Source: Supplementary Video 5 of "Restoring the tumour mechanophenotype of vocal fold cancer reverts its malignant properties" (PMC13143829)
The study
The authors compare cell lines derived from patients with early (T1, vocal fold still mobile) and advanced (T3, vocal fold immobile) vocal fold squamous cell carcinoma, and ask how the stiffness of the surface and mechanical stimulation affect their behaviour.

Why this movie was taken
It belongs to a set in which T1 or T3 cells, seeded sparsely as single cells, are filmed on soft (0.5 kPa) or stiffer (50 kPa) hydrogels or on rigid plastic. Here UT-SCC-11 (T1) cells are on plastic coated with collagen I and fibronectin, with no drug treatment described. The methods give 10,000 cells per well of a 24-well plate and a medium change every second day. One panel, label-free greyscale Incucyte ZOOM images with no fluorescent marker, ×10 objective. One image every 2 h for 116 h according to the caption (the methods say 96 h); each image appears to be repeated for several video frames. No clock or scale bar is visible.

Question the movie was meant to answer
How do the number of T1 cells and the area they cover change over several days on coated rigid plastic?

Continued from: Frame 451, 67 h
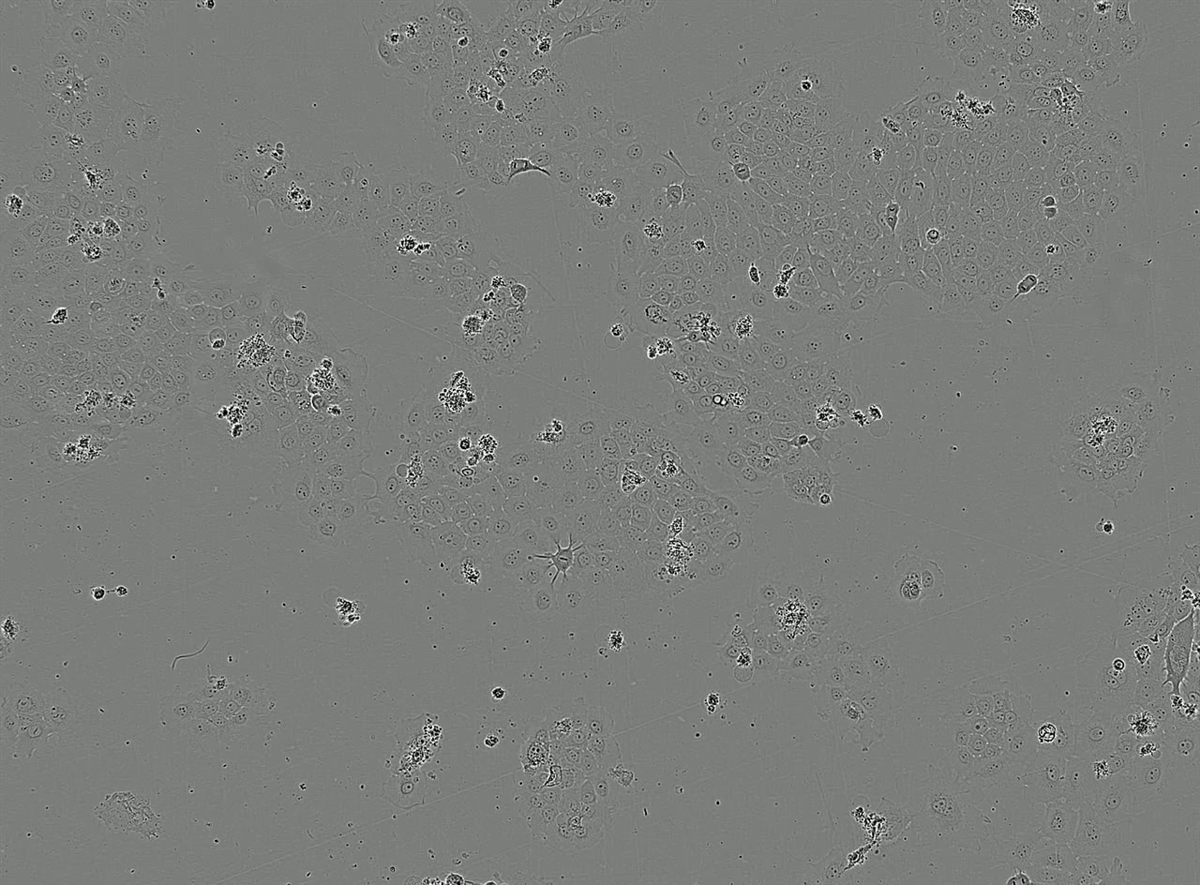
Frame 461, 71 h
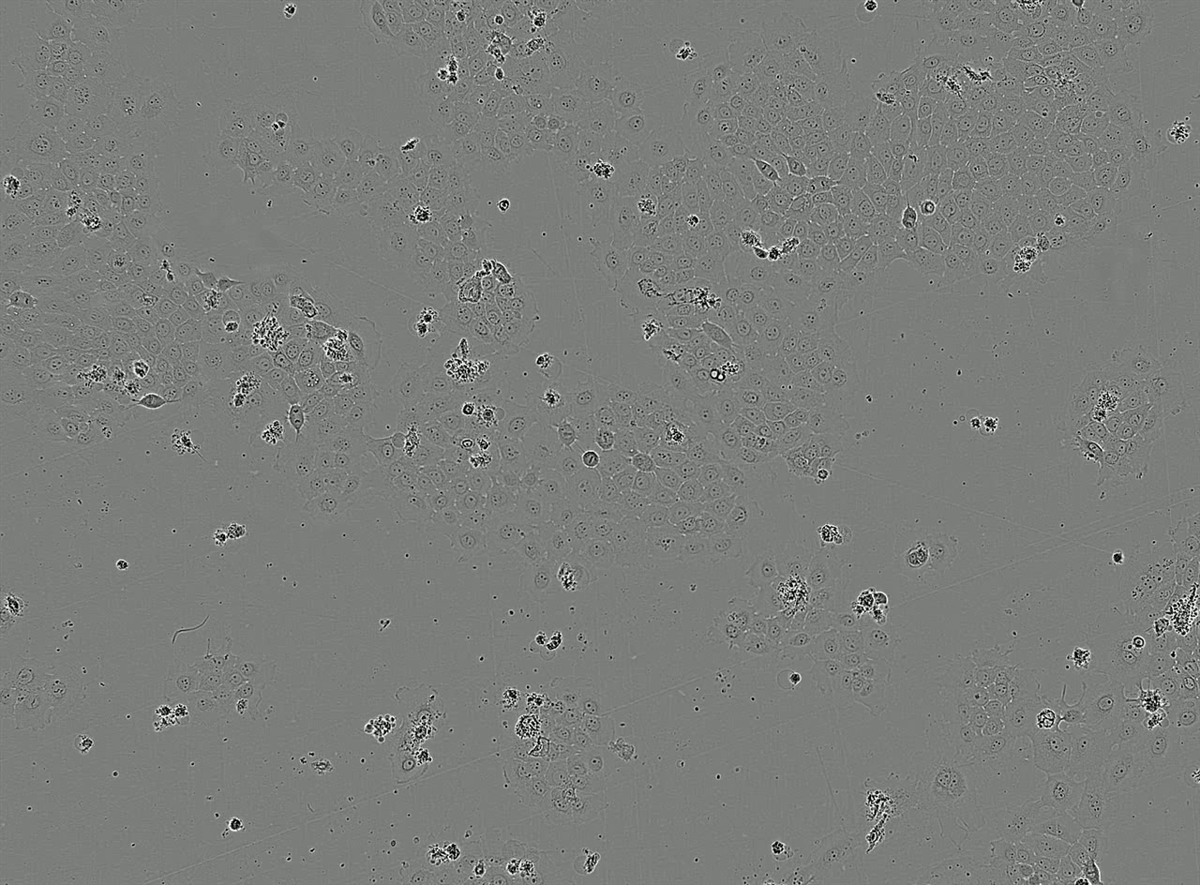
Division and death both continue in this T1 culture, with a small net gain in covered area. The barred, star-shaped cell in the lower central island has gone, and by 71 h flat nucleated cells fill its place, consistent with division and re-spreading, though daughters cannot be assigned. Higher in that island, a new sphere with a dark bar looks like metaphase. The tight pair in the upper right island has also dispersed among flat cells, which favours completed division.

Contraction ends badly elsewhere. A grainy, blebbed mass lies where the giant right-margin cell had pulled in, and another lies beside the former position of the upper right island's lower-edge spindle; apoptosis is probable in both. New spindles appear along the left-hand sheet.

Many clusters on bare matrix have vanished while others appear, all within one image in which the field also shifts, as a medium change would produce. Loose remains are being washed about, so their number is a poor measure of new deaths.

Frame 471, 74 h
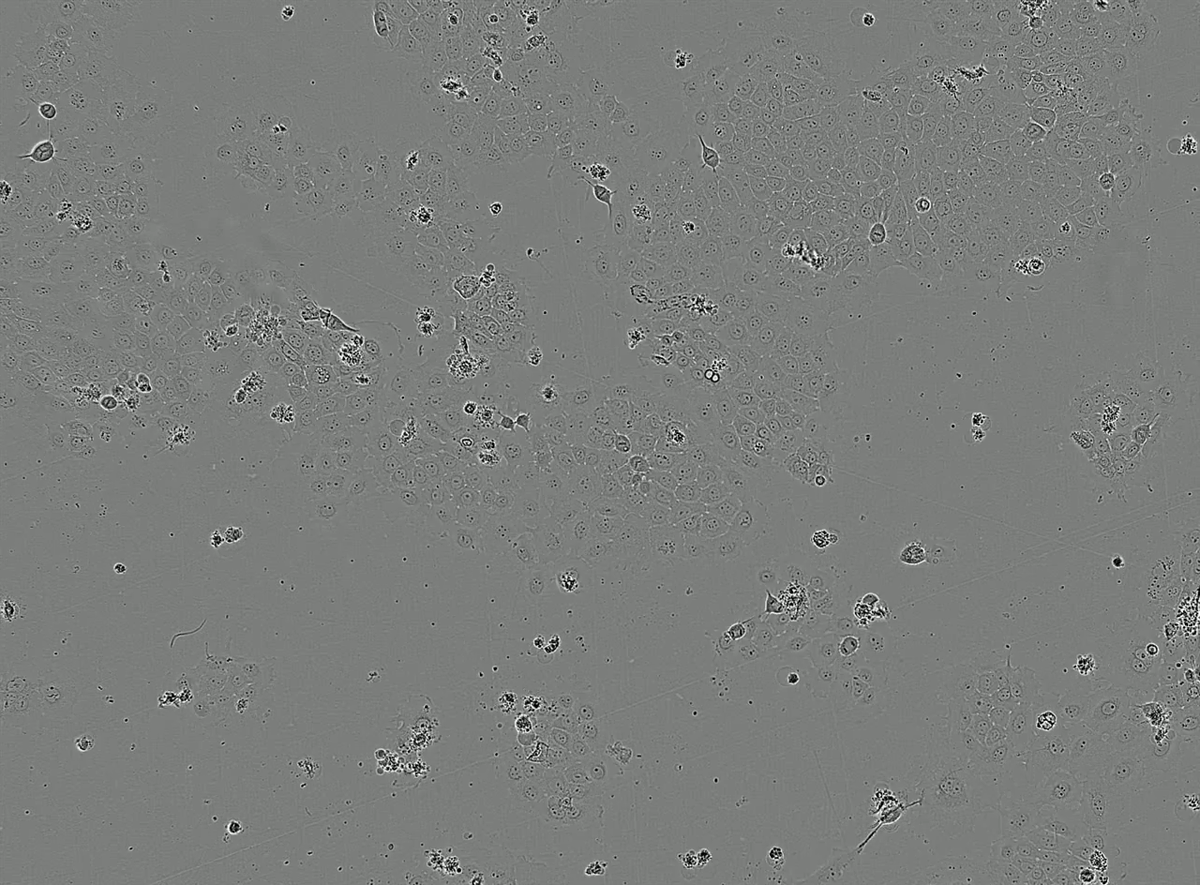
The T1 cells keep contracting in brief, scattered episodes, and most recover, so their adhesions probably hold while actomyosin tension rises and falls. The paired spindles inside the upper right island and most of those along the left-hand sheet have given way to flat cells by 74 h, although one spindle remains on that sheet's upper edge. Meanwhile, new tapered cells appear on the upper right island's left side, and two cells in the top left island have rounded up with thin tails, which could be early mitosis, stress or early death.

Division probably continues: the barred sphere in the lower central island gives way to flat cells, and two small angular cells sit joined nearby where none were contracted at 71 h, as expected of daughters re-spreading, although neighbours contracting together would look similar.

Not all recover. The far-right island's contracted cell is replaced by a small grainy mass, probably apoptotic. Near the bottom margin, a cell has drawn into a narrow body with long tails beside older debris; its fate is open. Covered area is almost unchanged.

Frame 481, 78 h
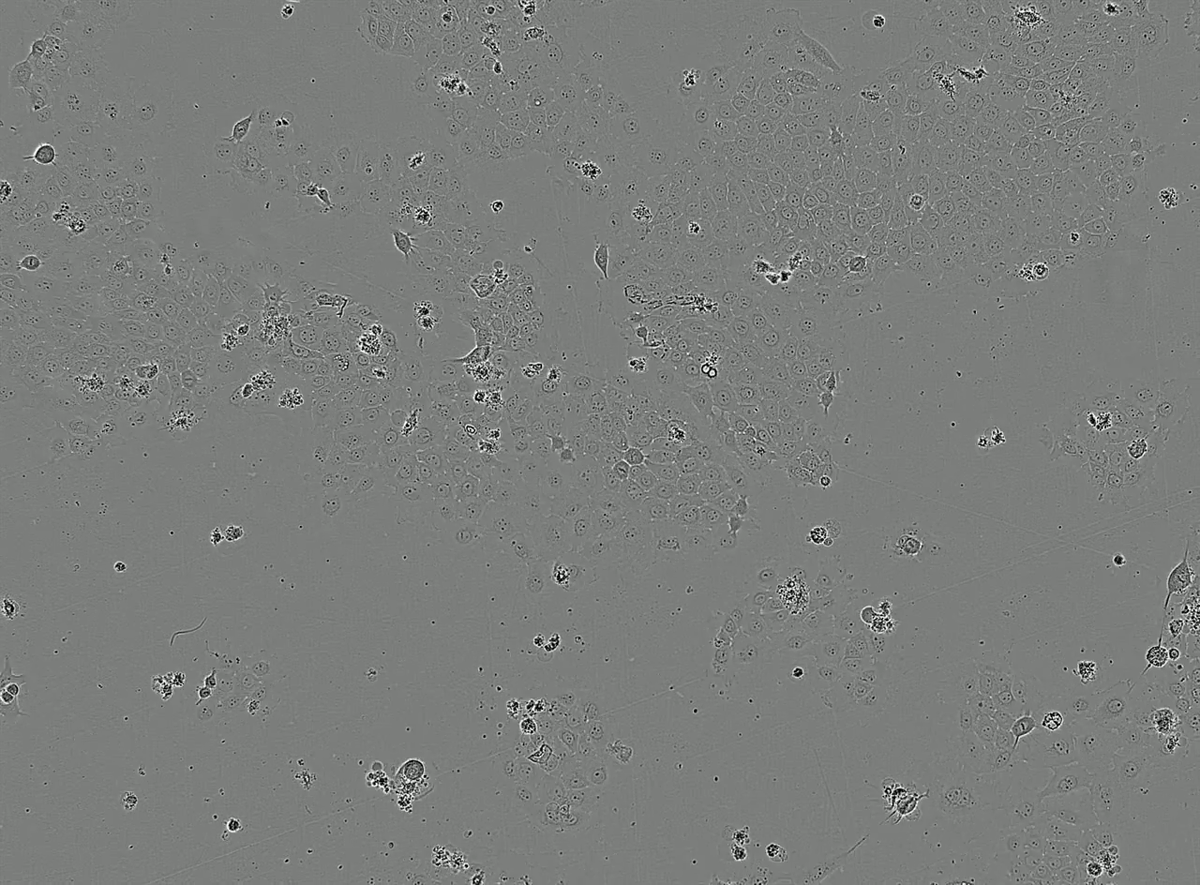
The T1 cells are still switching between spread and contracted states, and adhesion mostly survives. The tailed cell left of the upper right island is replaced by flat cells by 78 h, while a previously flat cell just below narrows to a spindle. In the island below and right of the lower central one, pulled-in cells also flatten, and the last spindle on the left-hand sheet's upper edge gives way.

New contraction appears on several islands, notably an arc-shaped cell beneath the small island above centre and a long-tailed cell at the right margin. Taut curved edges fit actomyosin pulling against anchored ends.

The joined pair in the lower central island is no longer distinct, but another lies nearby, possibly new daughters. The narrow cell near the bottom margin probably died, since a blebbed, spiky mass replaces it. Covered area changes little.

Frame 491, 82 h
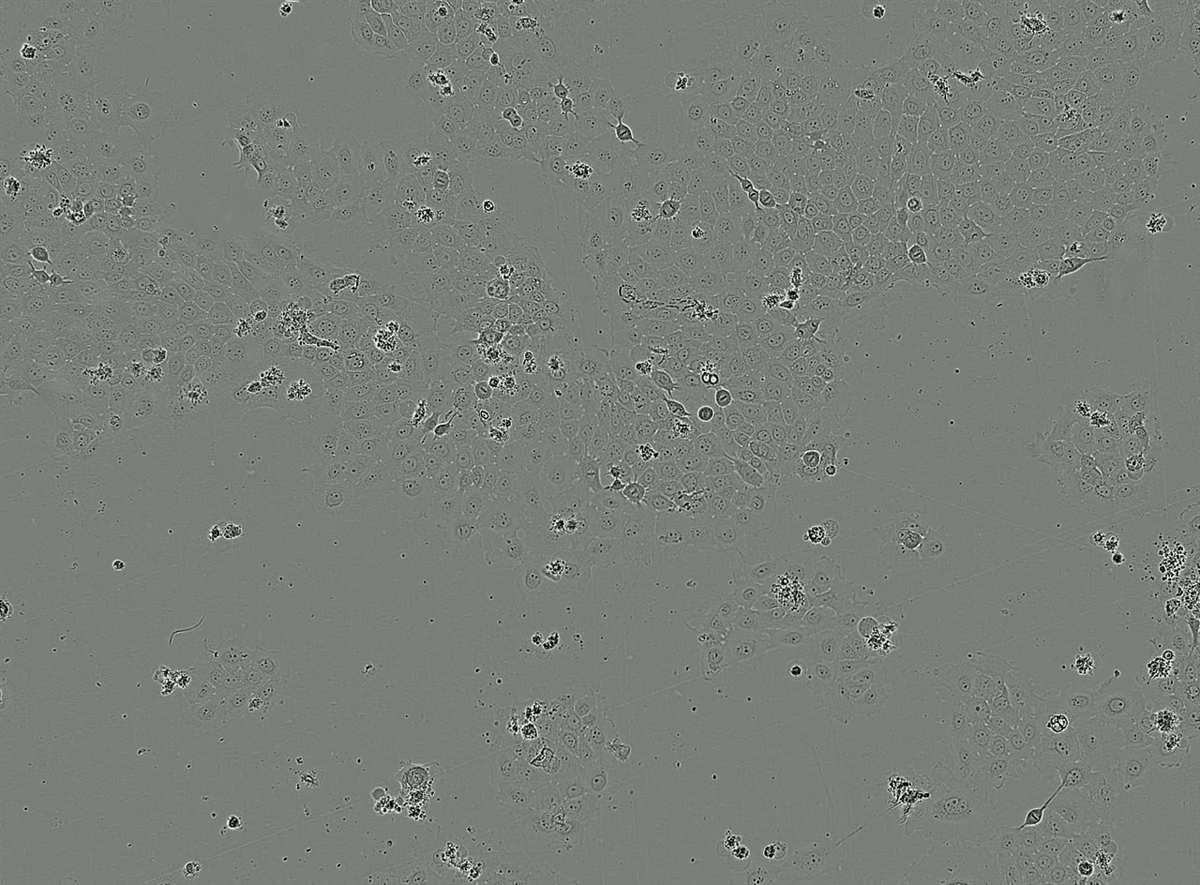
Contraction in the T1 cells again splits between recovery and death, with a small gain in covered area. The long-tailed cell at the right margin is replaced by a scatter of grainy fragments by 82 h, so its stretched shape probably preceded apoptosis and break-up. A rounded cell in the upper left island likewise gives way to a blebbed mass. By contrast, the spindle left of the upper right island and the pair on the right edge of the lower central island are replaced by flat cells, consistent with re-spreading.

New spindles appear on several islands, and the far-right island draws in its right-hand rim as its cells become more angular. This suggests actomyosin tension shared through cell junctions, although retraction of individual rim cells would look similar.

Two smooth spheres now sit close together in the lower central island, each with a dark central bar, as in metaphase. Near the lower right, a barred cell joined by a long strand to a flat neighbour is probably also in mitosis, with the strand as a retraction fibre.

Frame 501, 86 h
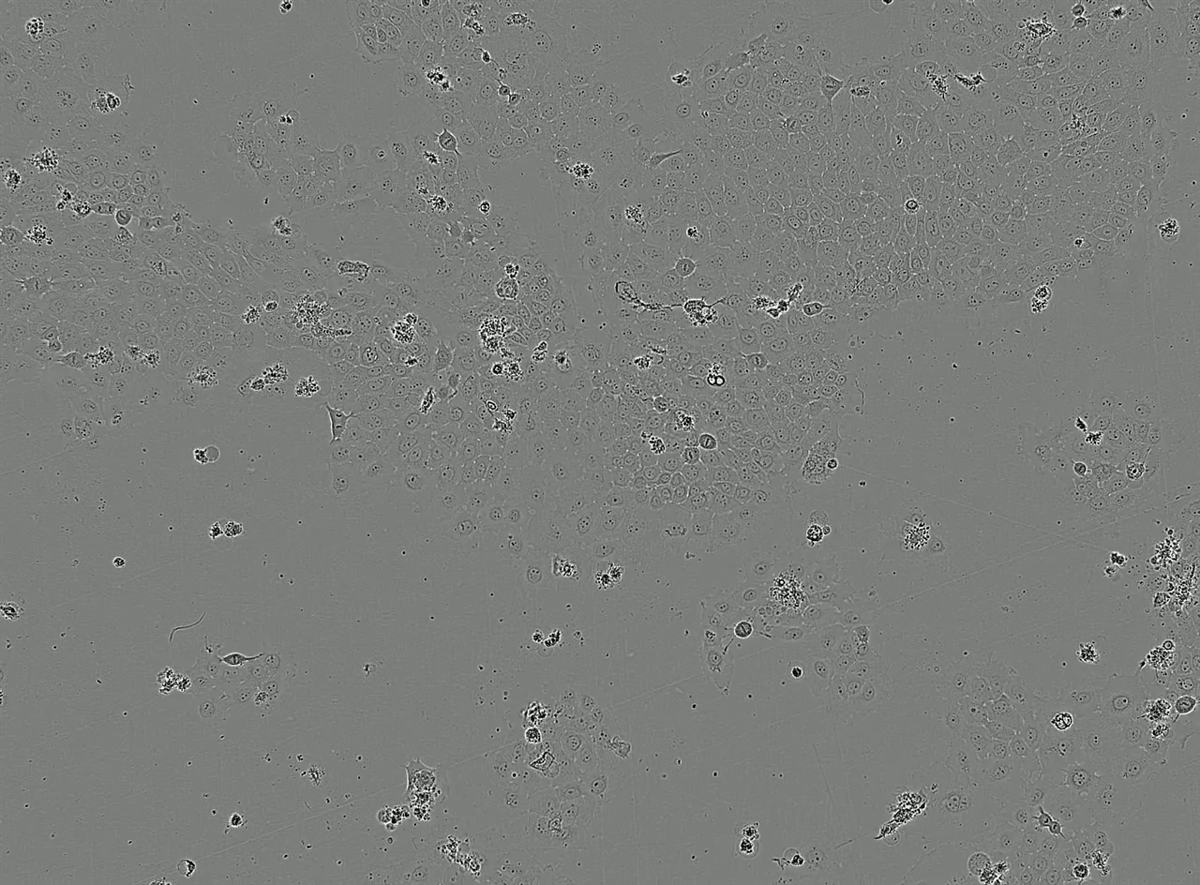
The T1 cells mostly relax this interval, while slow losses continue and covered area stays nearly constant. The far-right island flattens again by 86 h and its rim re-spreads, so its contraction was reversible and adhesion to the matrix held, although a small rounded cell now sits inside it. Most spindles in the lower central island and along the left of the upper right island have also gone. Near the lower right, the long strand disappears; the upper cell lies flat with a ruffled edge, and two small joined bodies replace the barred lower one, as expected of daughters.

Elsewhere, rounding leads to death. The compact cell in the tiny patch right of the lower central island becomes a blebbed mass, and the vacuolated round cell on that island's edge gives way to a granular, blebbed one; apoptosis is probable.

The two barred spheres in the lower central island are gone, with flat cells and no new remains in their place, consistent with completed division. Two other cells have rounded just below them, both with bars, and beneath the island a new sphere with a dark bar also suggests metaphase.

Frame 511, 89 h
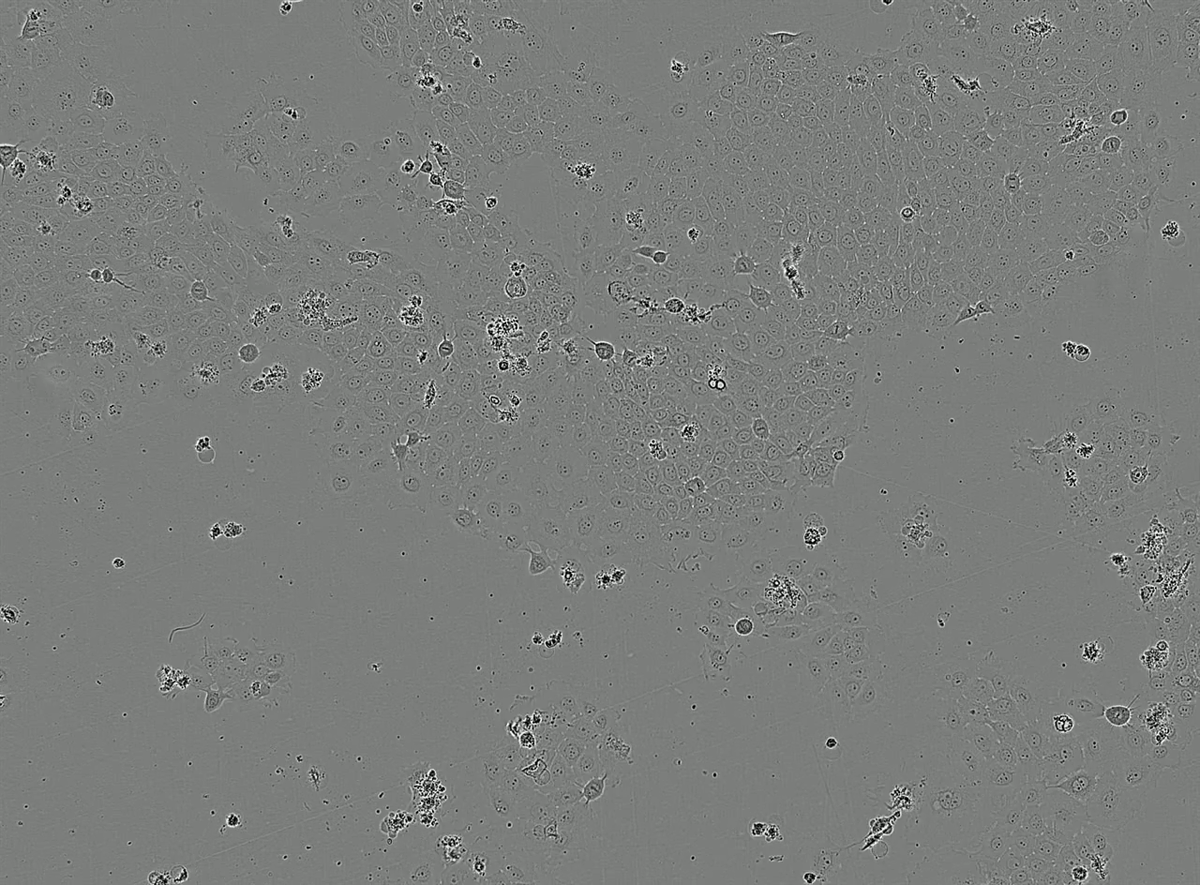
Many T1 cells enter or leave mitosis this interval, and most seem to do so without dying. Two adjacent barred cells in the lower central island, one of them a sphere, and a barred angular cell above them have given way to flat cells by 89 h with no new blebbed mass there, consistent with completed division and re-spreading, though daughters cannot be assigned. Earlier notes probably credited contraction with too much: some pointed, "reversible" cells carry such bars, so their arms may be mitotic retraction fibres.

The barred sphere below that island is still round, suggesting a slow or stalled metaphase.

New rounded, tailed cells appear on many islands, including a sphere in the left-hand sheet and a large cell with tails near the lower right, while the lower-left clump's spindle flattens. The round cells at the bottom right margin disappear, probably detached. Covered area edges up, so spreading and division slightly outweigh loss.

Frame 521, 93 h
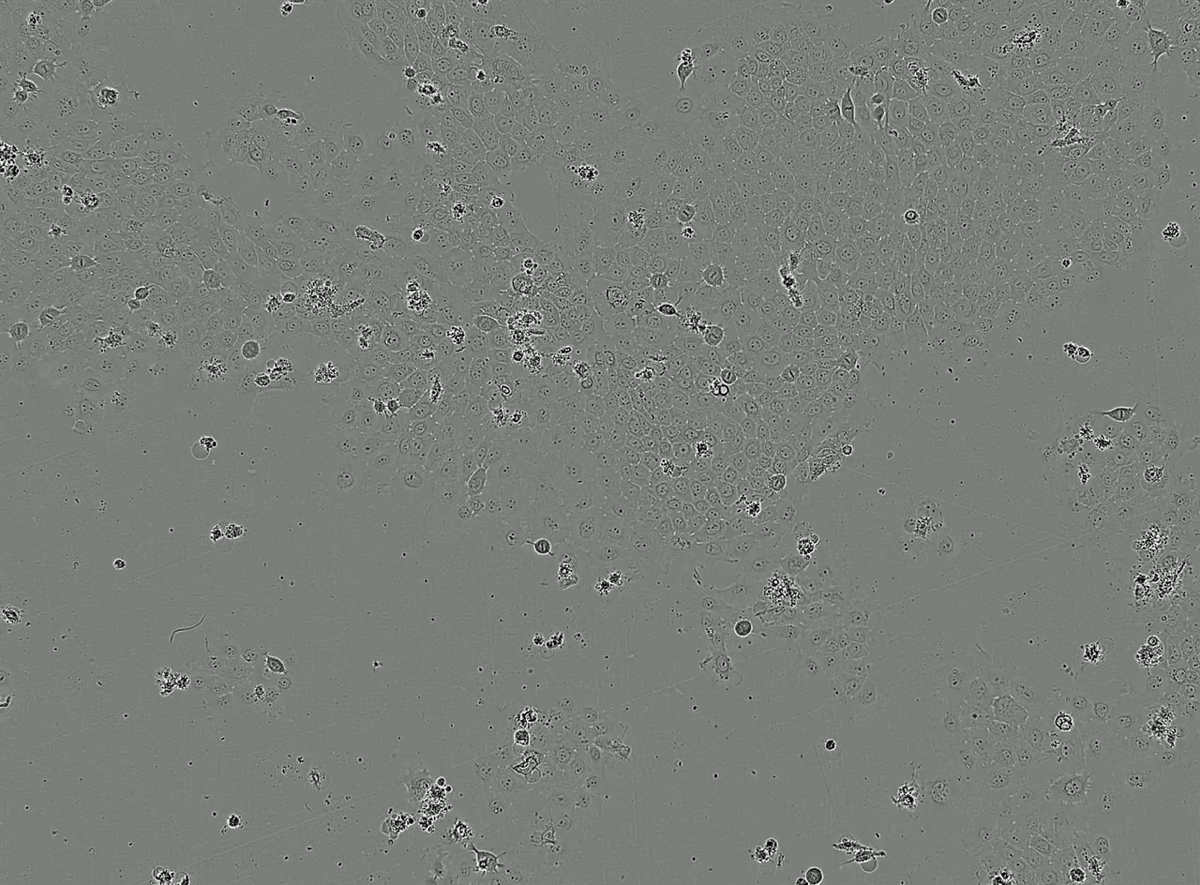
Many T1 cells still round up as if for mitosis, but more of them die now. Left of the lower central island's middle, a barred, tailed round cell is replaced by a blebbed mass by 93 h, and a dark, tailed cell to its right probably met the same end. Apoptosis after a stalled or faulty mitosis would explain this, though chromosomes are unlabelled. The barred sphere below that island has stayed round since 86 h, over three images or at least 4 h of recording; mitosis takes about 1 h in HeLa cells (PMC3180452), so arrest is likely.

Others may fare better. Two spiky barred cells between the joined islands are no longer in place, but similar cells stand close by, so they divided or merely shifted. The large tailed cell near the lower right disappears without a blebbed mass, consistent with division or re-spreading. On the lower central island's lower rim, a triangular cell becomes a tailed sphere with a dark bar, so it is probably in mitosis.

That island's right edge stays granular, as it has since 86 h, without a fresh collapse. New spindles appear in the upper right island. Covered area barely changes.

